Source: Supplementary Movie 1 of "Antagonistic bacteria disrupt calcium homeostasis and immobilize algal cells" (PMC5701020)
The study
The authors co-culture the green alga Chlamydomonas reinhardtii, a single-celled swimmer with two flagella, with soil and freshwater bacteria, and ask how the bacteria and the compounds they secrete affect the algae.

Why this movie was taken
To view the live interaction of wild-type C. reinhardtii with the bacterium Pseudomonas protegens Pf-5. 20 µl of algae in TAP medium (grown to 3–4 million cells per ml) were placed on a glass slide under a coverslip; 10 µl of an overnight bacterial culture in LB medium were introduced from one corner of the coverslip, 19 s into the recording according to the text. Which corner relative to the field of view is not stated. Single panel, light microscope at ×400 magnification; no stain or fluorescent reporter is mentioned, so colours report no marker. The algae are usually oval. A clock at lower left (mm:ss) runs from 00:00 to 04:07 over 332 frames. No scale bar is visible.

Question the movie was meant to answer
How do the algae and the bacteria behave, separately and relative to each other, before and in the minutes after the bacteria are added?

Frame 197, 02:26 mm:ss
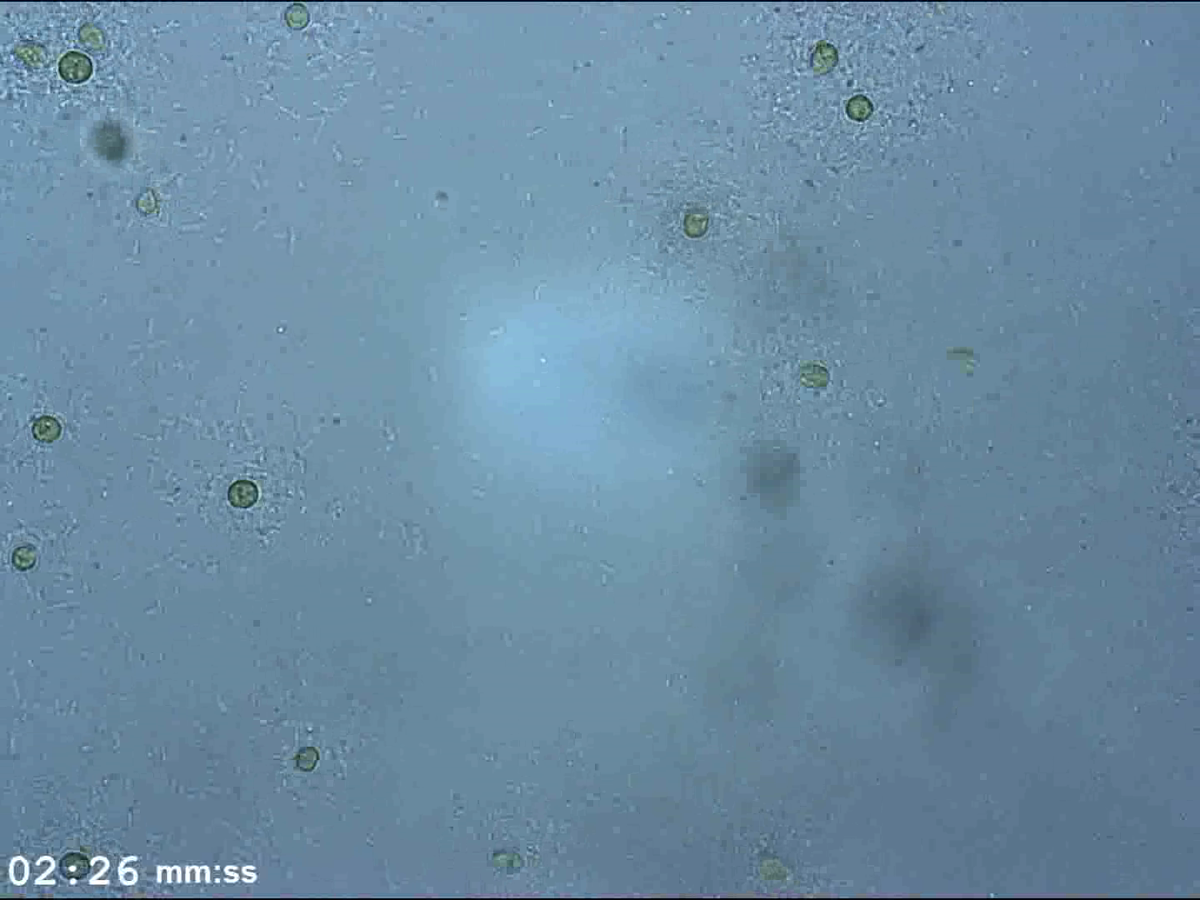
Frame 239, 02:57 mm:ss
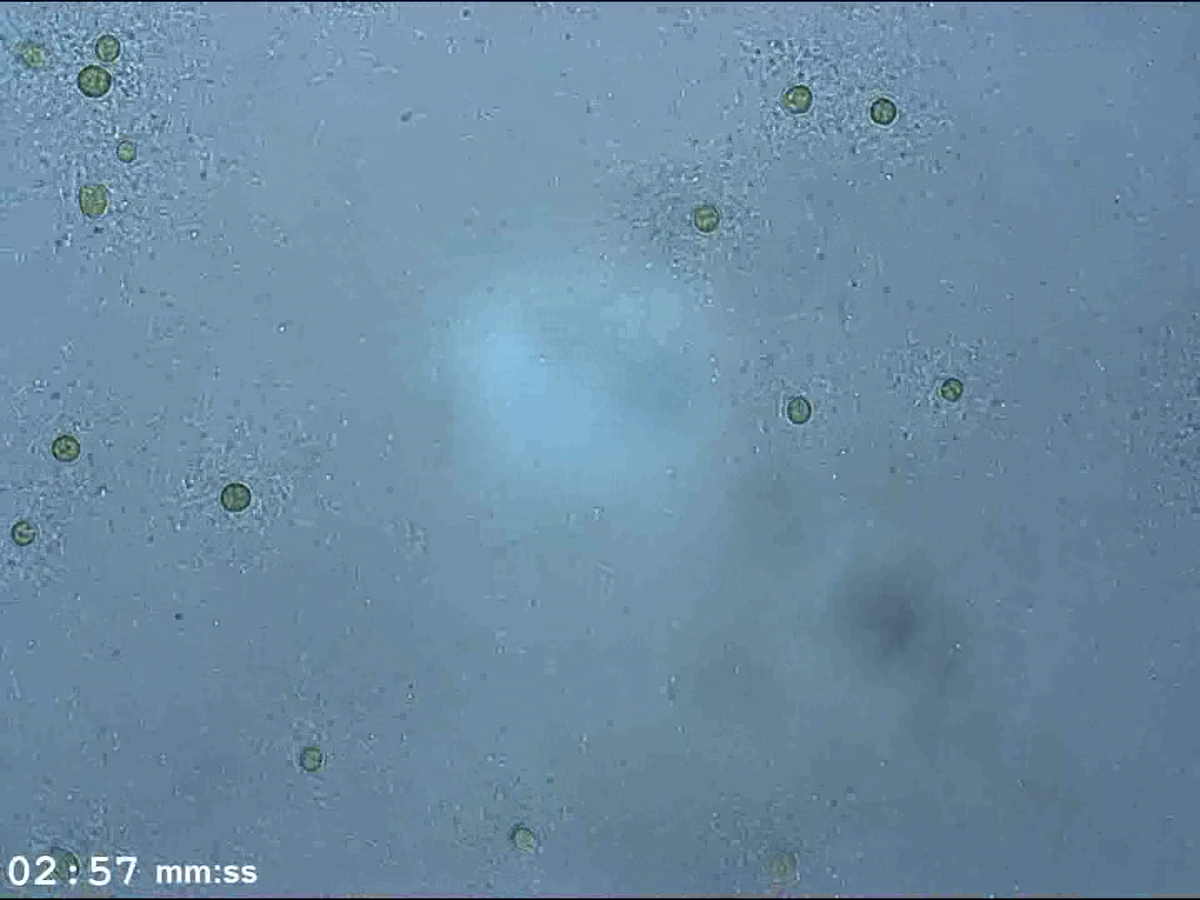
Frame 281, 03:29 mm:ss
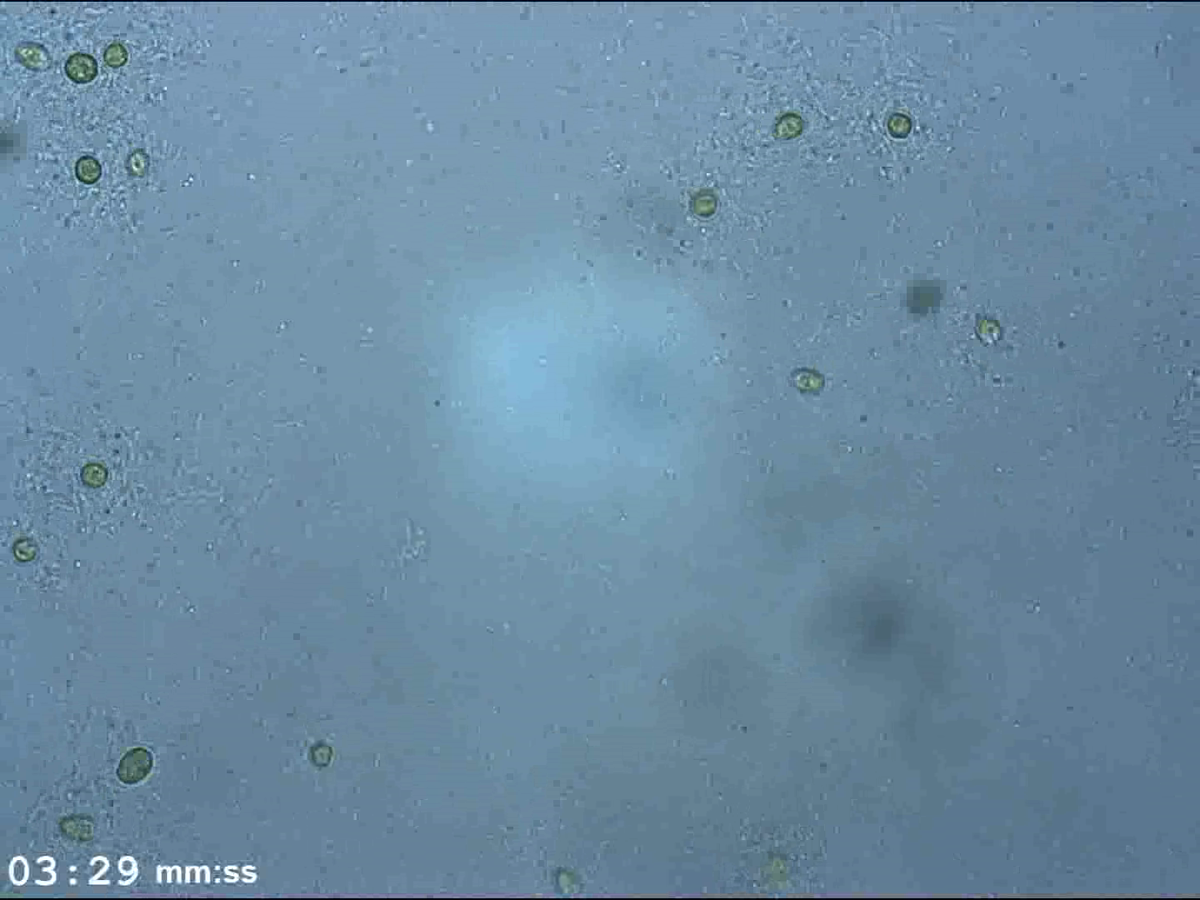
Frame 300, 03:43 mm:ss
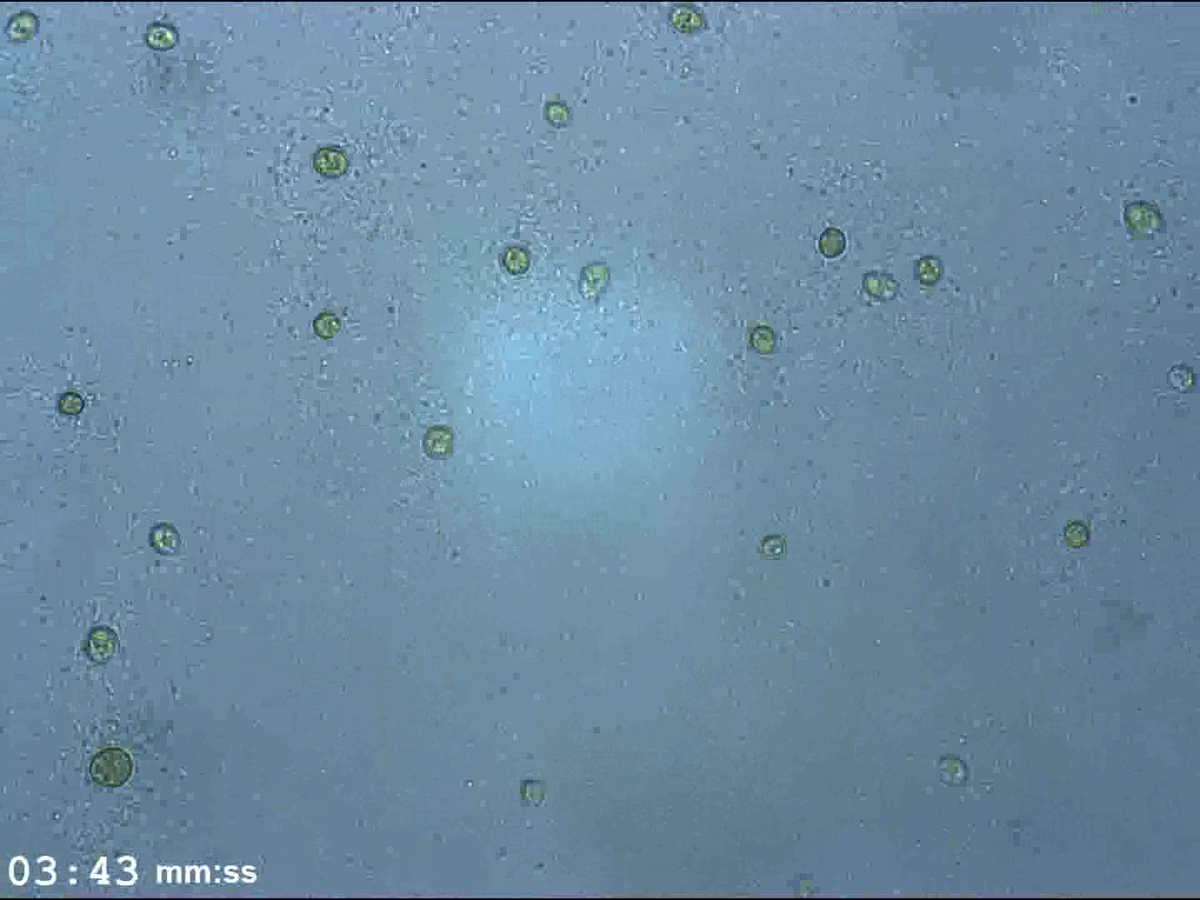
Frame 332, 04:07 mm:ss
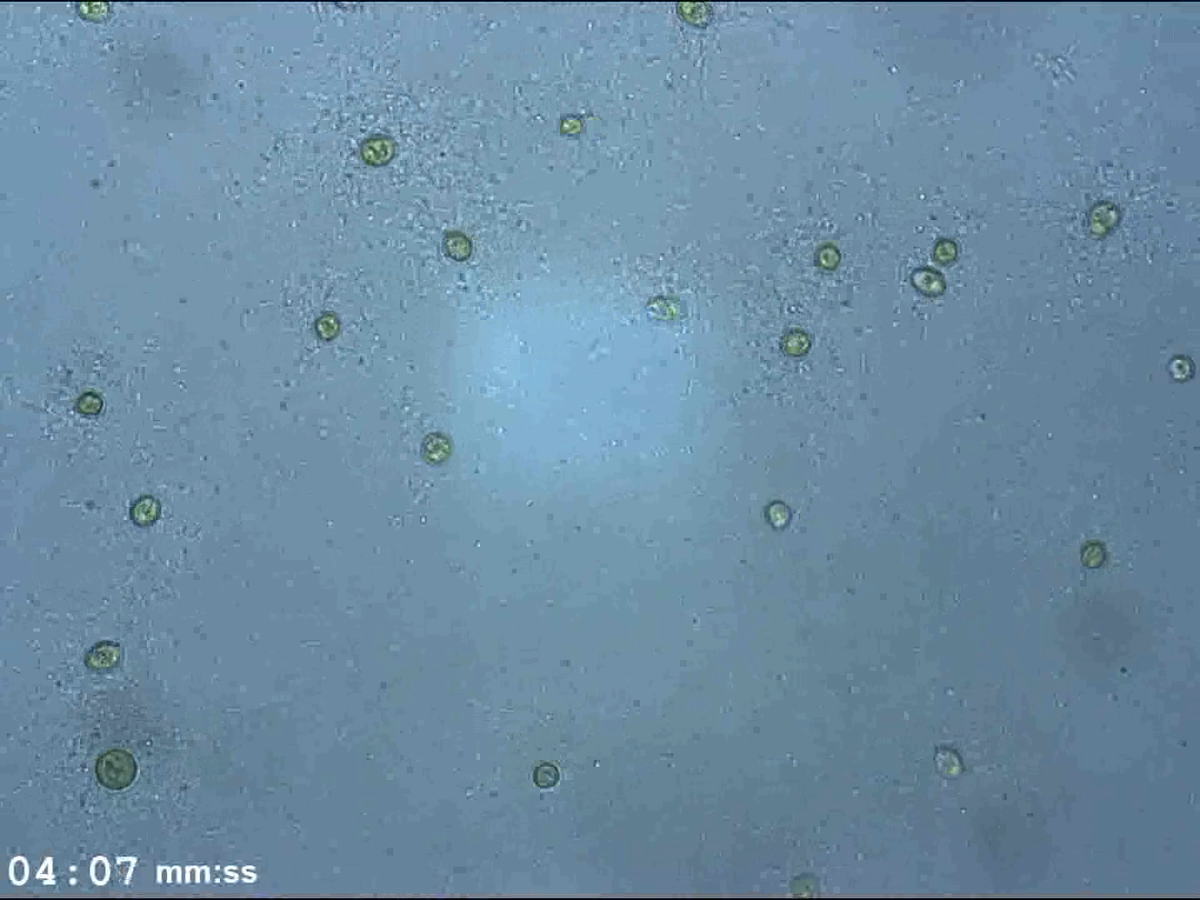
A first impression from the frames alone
Two 'arrested' algae creep steadily apart at about flagellar gliding speed. In frames 300, 303, 313, 322 and 332 the gap between these algae widens at every step, by roughly four cell widths in 24 s. Each moves about two cell widths, in nearly opposite directions, while most neighbours hardly shift. A shared current cannot do this, and persistent motion on this scale is too large for Brownian motion of a cell this size. Taking a cell as 8-10 µm wide (known, no scale bar here), each creeps at somewhat under 1 µm/s. Chlamydomonas is known to glide on glass at about 1-2 µm/s, driven by intraflagellar transport in flagella that adhere to the surface. Inference: some algae have stopped beating but kept surface-attached flagella and glide, so loss of swimming need not mean loss of flagella. Pushing by the dense rods is the main alternative.

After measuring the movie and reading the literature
Stalled algae among bacteria wander, with few gliding signs
Two stopped algae do end up much farther apart, but 14 of the 17 cells tracked around and including them wander erratically, most simply because swimming bacteria jostle them, although that cause has no control and slow crawling of one cell cannot be excluded.

What is missing comes first: no recording shows algae of this kind with killed bacteria, without flow, or with visible flagella, so the cause of the motion is untested.

The first reader saw two in-focus algae part while supposedly arrested, and proposed gliding on surviving flagella. The separation is real: the gap grows from 81 to 218 px, about 4.6 cell widths, in 24 s, with no field jump. The description around it does not hold. The gap first shrinks. The left cell wanders through scattered headings, and the right cell makes more of its net move in the last 6 s than in the 18 s before. Neighbours are not still: 8 of the other 15 tracked cells also end more than 20 px away.

The reader named the deciding test, diffusive against persistent motion. Pooled over 17 cells, squared displacement grows linearly with time (exponent 1.03, 0.84-1.18) and successive steps are uncorrelated; the same tracks with a steady 3 px/s run added give 1.63. Cell by cell, 14 of 17 fit a random walk. Three do not, and they may be drifting with flow; neither of the pair is among them. In an earlier field 14 of 16 fit. Two results count against me. A single track this short would reveal steady creep at the pair's speed only 41-80% of the time, and the pair's net moves are somewhat larger than random headings would give (P 0.045 and 0.014), although they were picked as the largest movers.

The motion is too large for heat alone. With an assumed 8-10 µm cell, diffusion is some 10-20 times the Stokes-Einstein value, within the range reported for inert particles among swimming bacteria. I infer jostling by the surrounding rods, at about 60%. The direct link failed: mobility did not follow bacterial texture, and steps did not follow bacterial asymmetry. Flow and weak residual beating remain.

Gliding matches in speed (0.86 µm/s) and can reverse, but the pair show no significant persistence and little alignment with their long axis. The paper shows flagella shed under orfamide A and none visible after 24 h of coculture, which is indirect, since these cells' flagella cannot be seen.

The text, Figs 1 and 2 and the supplement passages read do not describe this motion. The nearest paper opened, PMC11509676, has the physics in beads; only the object, a bacterially arrested alga, would be new. The gliding reading is not supported, though for one cell it is not excluded.

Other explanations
1. Flagellar gliding of the pair on retained flagella: about 12%. For: net speed 2.5-3.3 px/s, about 0.7-1 um/s, near 0.86 um/s for biflagellate gliding; gliding can reverse and a random walk has been proposed for it; nets exceed random headings at P 0.045 and 0.014; single-track power is moderate. Against: neither of the 2 passes the exponent or straightness test; long-axis direction changes, and displacement aligns only weakly with it (mean |cos| 0.73 and 0.71, random 0.64). Flagella are not resolved.
2. Weak residual beating: about 12%. For: in frames 128-229 three cells moved at most 67-110 px in 24 s, exponents 1.19-1.36 (only one of these three p<0.05). Against: no step memory in the finding's window.
3. Local currents: about 15% as main cause. For: tracks 14 and 16 drift smoothly at about 1 px/s (straightness 0.89, 0.97); track 5 is also straight (0.84). Against: they hardly account for close neighbours parting, unless at different depths.
4. Thermal motion alone: <1%; about 2 um rms (~7 px) expected in 24 s (Stokes-Einstein), 34 px measured.
Selection: with the whole-field spread the two largest of 17 are expected at 52 and 61 px (95th percentiles 66 and 81); observed 59 and 78. With the spread estimated without them they are unusual (P 0.0026 and 0.0014), so mobility differs between cells.

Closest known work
Nearest: PMC11509676 (opened): colloids among motile bacteria; MSD exponent 1 beyond ~0.5 s and enhanced diffusion through collisions. Same statistics; differs in beads and another bacterium. What would be new here is only the object: algae arrested by the bacteria themselves.
PMC4992151 (opened): introduction reviews bacterial baths, up to ~10x thermal in bulk; its own data are beads moved by algae, the reverse case.
PMC3679542 (opened): Chlamydomonas gliding at 0.86-1.49 um/s by dynein-1b/IFT, with reversals.
PMC11009677 (opened): same alga-bacterium pair; deflagellation, and cilia proposed to let rescued algae attach to surfaces; no creep in the passages read.
Seven searches showed no paper measuring displacement of arrested algae by surrounding bacteria.

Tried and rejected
Field shift inside the window: none seen. Mobility against bacterial texture: no correlation in either field. Push direction from bacterial asymmetry: none. Gliding alignment with the long axis: weak. Bacteria-free control in Movies 3 and 7: tracks are straight (median 0.79 and 0.95) from flow, median 0.24 and 0.31 um per frame, only 3-6% slow, so creep cannot be isolated. Movie 5: no tracks of 60 frames, so nothing measured. Single-track persistence test: underpowered (41-80% at the pair's speeds), so it cannot exclude gliding in one cell.

